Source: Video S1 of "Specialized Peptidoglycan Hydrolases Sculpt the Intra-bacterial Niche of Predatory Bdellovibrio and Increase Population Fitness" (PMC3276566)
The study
Bdellovibrio bacteriovorus is a small predatory bacterium that preys on other Gram-negative bacteria, growing in the prey's periplasm. The authors study two of its genes, bd0816 and bd3459, predicted to encode peptidoglycan (cell wall) enzymes, by comparing wild type with deletion mutants on different prey.

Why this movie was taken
It is the wild-type example, strain HD100, with E. coli K-12 MG1655 as prey; companion movies use other prey or a double mutant. Predator and prey were mixed, left 10 min at room temperature, then placed on a 1% agarose-Ca/HEPES pad. Time-lapse phase contrast, 100x objective, single panel, no fluorescent markers. The cells of interest are in the centre: an E. coli cell with an attached Bdellovibrio. Images were taken every 1 min; playback is 7 frames per second. Many frames in the file are repeats (104 frames, about 59 distinct), so file frames are not each 1 min. No clock is printed. Scale bar 2 µm.

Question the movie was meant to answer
What happens to the predator and to the prey cell, including its position and shape, over time, and when do any changes occur relative to each other?

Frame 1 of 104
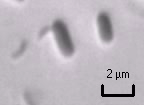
Bdellovibrio has attached to its prey but is still outside it, and the E. coli keeps its normal rod shape. The predator, a slim curved cell about 1 µm long, touches the prey's side wall just below one pole, with its body projecting outward. That end-on posture fits attachment by the non-flagellar pole, although the flagellum can't be resolved here. The prey, roughly 2.4 by 1 µm, is evenly phase-dense with straight sides, so its cytoplasm appears intact and its peptidoglycan is still holding the rod form against turgor. A second E. coli nearby has no visible predator and can serve as an internal control; another slender curved cell, probably a Bdellovibrio, lies unattached.

From other work, the predator opens a small pore in the outer membrane and peptidoglycan, squeezes into the periplasm, reseals the entry point and digests the prey cytoplasm while growing as a filament. The invaded prey typically rounds into a bdelloplast, which implies that its wall is modified without being destroyed. Bd0816 and Bd3459 are candidate enzymes for that modification. This wild-type sequence sets the reference: does the prey's shape change before, during or after entry? Contact began before filming, so attachment time is unknown.

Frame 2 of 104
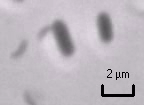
Bdellovibrio remains anchored outside its prey, and neither cell has visibly changed over this interval of probably a minute or less. The predator keeps the same contact point just below the prey pole, with its full body length still projecting outward, so entry has not visibly begun. The E. coli keeps its rod length, width and dense cytoplasm. The softer edges and weaker halos also appear on the predator-free neighbour, which points to a focus shift and not to wall loosening or leakage.

Holding one site fits stable attachment, though so short an interval cannot show that it is irreversible. In other studies, attached predators spend several minutes outside before entering, probably while they confirm the prey is suitable and start secreting enzymes. Any such enzyme action here has not yet altered the prey's overall shape.

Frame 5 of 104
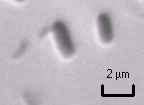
Bdellovibrio is still in the attached, pre-entry stage, and the prey's wall still holds it as a straight-sided rod of unchanged length and width. The predator keeps its contact just below the prey pole, with nearly all its body outside. It looks slightly fainter and shorter, but the unattached predator has faded too and the halos have sharpened around both E. coli, so this is a focus change and not evidence of entry. Only about one new time point is represented here.

The unattached Bdellovibrio has also stayed in place, although these cells swim many body lengths per second in liquid. The pad probably restrains it, so the attached predator's stillness is weaker evidence of firm adhesion than I suggested earlier; its end-on contact is the better evidence. Local pore-making could already be under way at the contact, below what phase contrast resolves, but no cell-wide prey rounding has accompanied attachment so far.

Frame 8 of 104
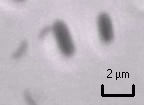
Bdellovibrio is still attached outside its prey, and neither cell has visibly changed, over what is probably only one new time point. The predator's curved body, about 1 µm long, can again be followed from its contact just below the prey pole to its free end. This supports the earlier reading that its apparent shortening was a focus effect: had the cell been sliding into the periplasm, the length left outside should have kept falling.

The E. coli stays a straight-sided, dense rod. Its halo weakens together with that of the predator-free neighbour, so the fading is optical and not loss of cytoplasm. The prey's wall therefore still resists turgor along the whole cell. Any enzymes the predator has delivered have either acted only locally at the contact or not yet loosened enough peptidoglycan to alter the rod, and phase contrast can't separate these possibilities.

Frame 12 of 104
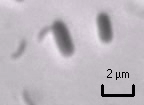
Bdellovibrio is still outside its prey and no step of entry is visible, over what is probably one new minute. In this sharper focal plane, its curved body reaches the E. coli at one narrow end just below the pole, while the rest, still about 1 µm long, stays free. Contact confined to one cell end strengthens the end-on attachment reading and fits a single small entry site, although any pore is too small to see.

The E. coli remains a straight-sided rod. Its slightly paler far end is within the range of focus effects and doesn't show cytoplasm being lost. The predator-free neighbour has not lengthened either, as expected on a Ca/HEPES pad with no added nutrients, so later changes in the prey's shape are unlikely to come from ordinary growth. With at least 10 min since mixing, attachment without prey rounding has now persisted through several time points.

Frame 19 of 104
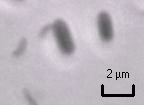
Bdellovibrio is still in its attached, pre-entry phase, and the prey shows at most a very slight change over about two more minutes. The predator keeps its narrow end at the same site just below the prey pole, with most of its body outside. It looks fainter now, but so does the unattached predator, so this doesn't indicate entry.

The E. coli remains a rod. It is perhaps 4% shorter and slightly broader than at the start, while the predator-free neighbour has kept its length. This is close to what can be resolved, so it is only a possible first hint of wall loosening. Its far end, paler earlier, is dense again, confirming that no cytoplasm was being lost there; the slight paling now near the attached pole is probably focus too.

Filming has covered about 6 min, so contact has lasted at least that long without obvious rounding. Attachment alone therefore doesn't promptly remodel the whole wall. The predator may be preparing a pore or secreting enzymes, but neither is visible.

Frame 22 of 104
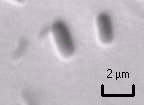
Bdellovibrio is still attached outside its prey, and neither cell has clearly changed over what is probably a single new minute. The predator's free end lies about as far from the E. coli wall as before, so there is no sign that its body has begun moving through a pore. It looks fainter, but the unattached predator has faded at least as much, so this is a focus change and not entry.

The E. coli keeps its straight-sided rod shape. The slight shortening suspected a minute ago has not reversed in this different focal plane, while the neighbour's length is still unchanged, so a very slow loosening of the prey's wall stays possible but unproven. Its attached pole, slightly pale before, is dense again, while the far end has paled along with that of the predator-free neighbour. This supports the view that the paling was optical and that no cytoplasm was lost near the contact. The prey's peptidoglycan still holds the rod form, so any enzyme action remains local or slight.

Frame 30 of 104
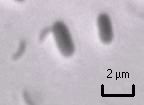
Bdellovibrio remains attached outside its prey, and entry has not visibly begun after about two more minutes. With the focus sharper again, the predator's arched body can be followed from the same site just below the E. coli pole to a free end that has not drawn closer to the wall. About 1 µm of it is still outside, which confirms that its earlier faintness was optical.

The prey is still a rod, but compared with a similarly focused view about five minutes ago it is slightly broader, by about 5%, while the predator-free neighbour is no wider. The change is small, though it fits the earlier hint that the prey's wall is slowly yielding to turgor.

Contact has now lasted about 9 min on film without obvious rounding. If the predator is already secreting wall enzymes, their effect on the whole cell is still near the limit of detection. Alternatively, it may not yet have committed to entry; stillness alone can't tell these apart.

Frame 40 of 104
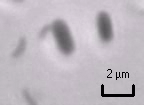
Bdellovibrio is still mostly outside its prey, while the E. coli is probably starting to round. The predator's narrow end holds the same site just below the E. coli pole over about three more minutes, and its curved body reaches about as far from the prey wall as before, allowing for the softer focus. If it had moved far through a pore, that outside length should have shrunk.

The prey remains a rod, but it is now about 5% shorter and up to 10% broader than in its first views, and the broadening runs along the whole cell and not only near the attached pole. The predator-free neighbour blurs at the same time yet keeps its length, so focus doesn't explain all of the change. The prey's wall has probably begun to loosen cell-wide before entry. The paler flank and far end have become dense again, giving no sign that cytoplasm was lost there.

Attachment has now lasted about 12 min on film. The predator is probably preparing its entry site, but only inward movement would distinguish this from a stalled attachment.

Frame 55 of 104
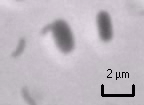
The prey is now clearly rounding while most of Bdellovibrio is still outside. Over about four minutes the E. coli becomes shorter and broader, its length-to-width ratio falling from about 2.3 to 1.9, with its far flank bowing outward. The sharper current focus leaves the predator-free neighbour a slim rod, so blur can't explain the change. The slow broadening seen earlier has sped up, and it runs along the whole cell.

The predator's free end makes its first clear move toward the prey wall only in the last minute, when its reach drops from about 0.85 to 0.65 µm while the unattached predator keeps its length. This is probably the first inward movement, though tilting could also shorten its outline.

Wall remodelling therefore seems to start before visible entry. In earlier work, prey rounding was assigned to the secreted endopeptidases Bd0816 and Bd3459, which cut peptidoglycan cross-links (PMC4686830). They probably reach the prey wall through the contact site here, so that it no longer holds a rod against turgor. The prey stays dense, with no sign of lysis, which suggests controlled loosening and not wall destruction.

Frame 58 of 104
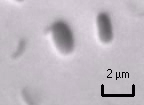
Bdellovibrio is now probably moving into its prey. In what is likely one new minute, the part of the predator still outside shrinks by nearly half, from about 0.65 to 0.4 µm, at the same site just below the E. coli pole. The focus has shifted and fades both predators, but the unattached one keeps its full outline, so fading alone is a poor explanation. The continued shortening strengthens the earlier reading of inward movement over tilting, though tilting isn't excluded.

The prey is already broad and becomes more oval, shortening a little further, while its predator-free neighbour stays a slim rod. Rounding was therefore well under way before most of the predator's body had gone in, and it continues alongside entry. A more deformable wall would probably help make room in the periplasm. The prey's paler far end matches the neighbour's, so it shows no cytoplasmic loss. The predator can't yet be made out inside.

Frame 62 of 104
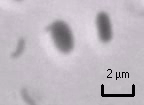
Bdellovibrio is probably still moving into its prey, more slowly: over what is likely one new minute, the part left outside shortens from about 0.4 to 0.3 µm at the same site just below the prey pole. The difference is close to the measurement limit. However, the focus now shows the unattached predator more distinctly and at full length, so blur is a poor explanation for the attached cell's short stub. This modestly favours entry over tilting.

The E. coli changes little in this minute alone, but compared with the similarly focused view two minutes ago it is clearly shorter and broader, its length-to-width ratio down from about 1.9 to 1.75. Its predator-free neighbour remains a slim rod. The wall is therefore still yielding while the predator squeezes through, so rounding both precedes entry and accompanies it. The prey's far end is evenly dense again, confirming that its paling was optical, and there is no sign of lysis or leakage around the entry site. The predator's inner portion still can't be distinguished from the dense prey.

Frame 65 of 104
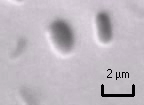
Bdellovibrio has probably moved almost entirely into its prey, but this frame alone can't confirm it. Over what is likely one new minute, the stub left outside shrinks from about 0.3 µm to at most a slight bulge at the same site just below the prey pole. Focus has shifted and the unattached predator is much fainter, yet its full length can still be traced, so blur alone probably doesn't account for the loss. A thin tail end could still be hidden.

The E. coli stays dense and keeps rounding: compared with the similarly focused view two minutes ago it is shorter and about 5% broader, while the neighbour is unchanged. Its paler far end is matched by the neighbour's, so there is no sign of leakage at a time when the wall has presumably been breached. That fits a narrow pore filled by the predator's own body, with the inner membrane still holding the cytoplasm. The wall goes on yielding through this last part of entry, so loosening has not yet stopped.

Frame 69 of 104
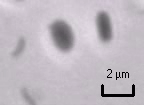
Bdellovibrio is now almost entirely inside its prey. Over what is probably one new minute the focus has sharpened, and the unattached predator can be traced clearly at full length, yet only a slight corner, perhaps 0.1 to 0.2 µm, remains at the entry site just below the E. coli pole. This supports the previous reading that the stub's loss was not just blur. Its stepwise shortening at one fixed site also fits entry better than detachment or tilting. Visible entry has therefore taken roughly five minutes, after at least 15 min attached.

The prey is now a smooth oval of about 2.0 by 1.3 µm, and it is still rounding slowly: its length-to-width ratio has fallen from about 1.75 to 1.6 in two minutes, while the neighbour's is unchanged. The wall therefore keeps relaxing as the last of the predator goes in. The prey's far end is dense again, with no sign of cytoplasmic loss. The predator is presumably in the periplasm, but it can't be distinguished from the dense prey, and pore resealing is not visible.

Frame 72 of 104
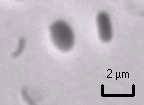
Bdellovibrio is now essentially inside its prey, and the prey is still rounding slightly over what is probably one new minute. The sharper focus outlines the unattached predator crisply along its whole length, yet the invaded E. coli has only a small angular shoulder at the entry site just below its pole. That rules out a sizeable stub hidden by blur. The shoulder could be the predator's last tip, or prey wall still distorted around the pore, and phase contrast can't tell which.

The prey is an oval of about 1.9 by 1.3 µm. It is slightly broader and shorter than a minute ago, although the better focus makes its rod-shaped neighbour look a little slimmer, so blur is not the cause. Wall loosening thus continues after most of the predator's body has entered, and has not yet clearly stopped. The prey's far half looks slightly paler, but similar changes have come and gone with focus, so it isn't yet evidence of cytoplasm being digested.

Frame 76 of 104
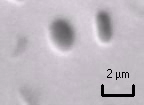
The invaded E. coli now holds together as a bdelloplast, the rounded prey with Bdellovibrio inside, and it looks slightly rounder over what is probably one new minute. Its length-to-width ratio is about 1.45, compared with about 1.65 in a roughly similar focal plane three minutes earlier, but the strong blur limits what can be said about the last minute alone. The shoulder at the entry site is no longer seen. That can't be trusted yet, because the unattached predator has blurred almost away too.

The prey stays an oval beside a neighbour that is still a rod, so it neither bursts nor collapses as entry ends. Its remaining peptidoglycan evidently still bears the load, as expected if the wall is only partly loosened. Its far end pales along with the neighbour's, so digestion of the cytoplasm can't be inferred. In other work, digestion and predator growth take hours, so little visible loss of density is expected this soon.

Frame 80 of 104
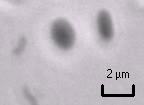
Bdellovibrio now appears to be fully inside its prey, and the bdelloplast has rounded a little further, to a length-to-width ratio of about 1.4. The unattached predator can again be traced along its curved length, yet the wall just below the prey's pole is smooth, with neither stub nor shoulder. The shoulder's earlier loss was therefore probably not just blur: either the last tip has gone in or the wall around the pore has relaxed. Resealing of the pore would fit, but can't be seen directly.

The E. coli is an oval of about 1.9 by 1.4 µm. Its neighbour's ends look more tapered in this focal plane and its edges are softer, but it is still much narrower, so the prey's breadth reflects real remodelling. The prey's far half is dense again, so its recent paling was not digestion of the cytoplasm. The darkest region can't be taken as the predator's position inside, because the neighbour's density has shifted the same way.

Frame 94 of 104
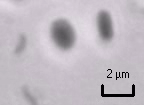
The bdelloplast stays stable over about four more minutes, with Bdellovibrio apparently fully inside. The wall below the prey's pole remains smooth while the unattached predator can be traced along its length, so the loss of stub and shoulder has lasted and was not a passing focus effect. The predator therefore shows no sign of backing out.

The invaded E. coli keeps its oval outline of about 1.9 by 1.4 µm and its density, beside a neighbour that is still a rod. Its length-to-width ratio has stayed near 1.4, so rounding, which began before visible entry and continued through it, has now stopped. Continued unchecked cutting of peptidoglycan should have led to more swelling or lysis, so the wall-loosening activity has probably fallen or run out of accessible cross-links. The lack of visible leakage fits a sealed pore but doesn't prove it; in other work the entry pore is ringed by a collar of peptidoglycan and then sealed (PMC10482364). Predator growth and digestion can't be seen yet, and wild type alone can't assign the rounding to Bd0816 or Bd3459.

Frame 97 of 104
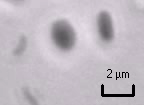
The bdelloplast is unchanged over what is probably one new minute, with Bdellovibrio still apparently enclosed. No stub has reappeared at the former entry site, although the unattached predator, slightly blurred, can still be followed along its full length. The invaded E. coli keeps the same oval outline while its neighbour stays a rod, so the prey's remodelled wall continues to bear the load without further swelling or collapse.

One end of the prey looks paler, but the matching end of the predator-free neighbour pales at the same time. This is therefore a focus change and not a sign that cytoplasm is being digested, and the darker remainder can't be read as the predator's position. The predator has probably begun its periplasmic phase, but phase contrast shows neither its growth nor its digestive activity at this stage.

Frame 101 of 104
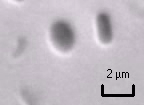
The bdelloplast remains stable over what is probably one new minute, with Bdellovibrio still apparently enclosed. The E. coli keeps its oval outline, about 1.4 µm wide, beside a predator-free rod about 0.9 µm wide. No stub has reappeared at the entry site, though the unattached predator is fainter here, so a very small protrusion could be missed. The prey's recently pale end is dense again and its opposite end has lightened, with a matching shift in the neighbour, which confirms that the paling was focus and not digestion.

The predator has been almost entirely inside for about 9 min, and the prey has held this final shape for about the last 6 min. Its remaining peptidoglycan, though remodelled, evidently still supports the cell, which fits wall-loosening activity that is limited in time or extent. Whether the predator stops that activity or its substrate runs out can't be told from this movie, and any early periplasmic growth remains hidden within the dense prey.

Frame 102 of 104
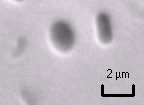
The bdelloplast shows no change, and none is expected, because this view most likely repeats the previous time point. Bdellovibrio still appears enclosed, and the E. coli keeps its smooth oval outline and its density beside the rod-shaped, predator-free neighbour. This frame therefore adds no further evidence that the remodelled wall is stable. Nothing protrudes at the former entry site, although the unattached predator is still faint, so a very small tip could again be missed.

The unattached predator has stayed a short distance from the invaded prey without reaching it, so this bdelloplast's rounding is best attributed to the single predator seen entering. In other work, an occupied prey tends to resist a second invader, with the rounding itself linked to that occupancy signal (PMC4686830), but this cell, probably held by the pad, doesn't test that. Digestion and growth inside remain unresolved.

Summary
*Bdellovibrio* attacks by attaching end-on to its prey and squeezing through one site; in other work this site is a pore into the periplasm that is resealed behind the predator (PMC10482364). Times are estimated at one image per minute; the file holds about 30 distinct images, so it covers about 29 min. For about 15 min the predator stayed mostly outside, fixed just below the pole of a rod-shaped E. coli (about 2.4 by 1 µm). In the first 12 min the prey shortened by about 5% and broadened slightly, while its predator-free neighbour kept its length. From about 12 min rounding sped up. The exposed predator then shortened at the same site, from about 0.85 µm to almost nothing, between roughly 15 and 20 min, and by about 23 min the entry site looked smooth. Rounding continued through entry and stopped at about the same time, near 22 to 23 min. The prey then stayed a dense oval (about 1.9 by 1.4 µm) to the end, beside a neighbour that was still a rod. The predator probably loosened the prey's peptidoglycan enough to change its shape without lysis. The pore, its resealing, prey digestion and predator growth were not visible.

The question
The movie answers the question clearly for this one cell pair at the level of cell shape and position. The predator goes from attached to apparently enclosed, and the prey goes from rod to oval bdelloplast. Rounding begins before visible entry, runs alongside it and ends with it. The prey's length-to-width ratio is about 2.7 at the start, 2.3 in frame 40 and 1.9 in frame 55, when most of the predator is still outside, so about half of the change comes before most of the body enters. It is about 1.6 in frame 69, when entry is nearly complete, and 1.4 from frame 80 onward. Exact onset is only partly resolved, because the early change is near the resolution limit and early penetration could be hidden. This movie alone cannot assign rounding to Bd0816 or Bd3459. In the companion movie of the double mutant on the same prey, the predator enters and the prey stays close to a rod, which fits earlier work assigning rounding to these two endopeptidases (PMC4686830).

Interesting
1. The prey may gain volume. Treated as a rod becoming an ellipsoid, its volume rises by roughly 20 to 30% and its surface by less than a tenth, probably more than the predator's own volume would explain. Water entry into a loosened wall is possible. Confidence is low, because blur or flattening could mislead. Test with 3D membrane and periplasmic markers.

2. Attachment lasts at least 15 min on film, but most of the body enters within about five. Preparing the site, or a commitment signal, may limit the rate more than passage does. The delay is clear here, its cause unknown. Test many pairs with timed attachment and fluorescent reporters of secreted enzymes.

3. Rounding stops at an oval just as entry finishes, and the prey broadens along its whole length with no clear gradient from the entry site. Enzymes could spread quickly through the periplasm and then be inhibited, run out of substrate or no longer be delivered once the predator is inside. I am confident of the plateau, not of its cause. Test by tracking tagged Bd0816 and Bd3459, and by measuring peptidoglycan cross-links over time.

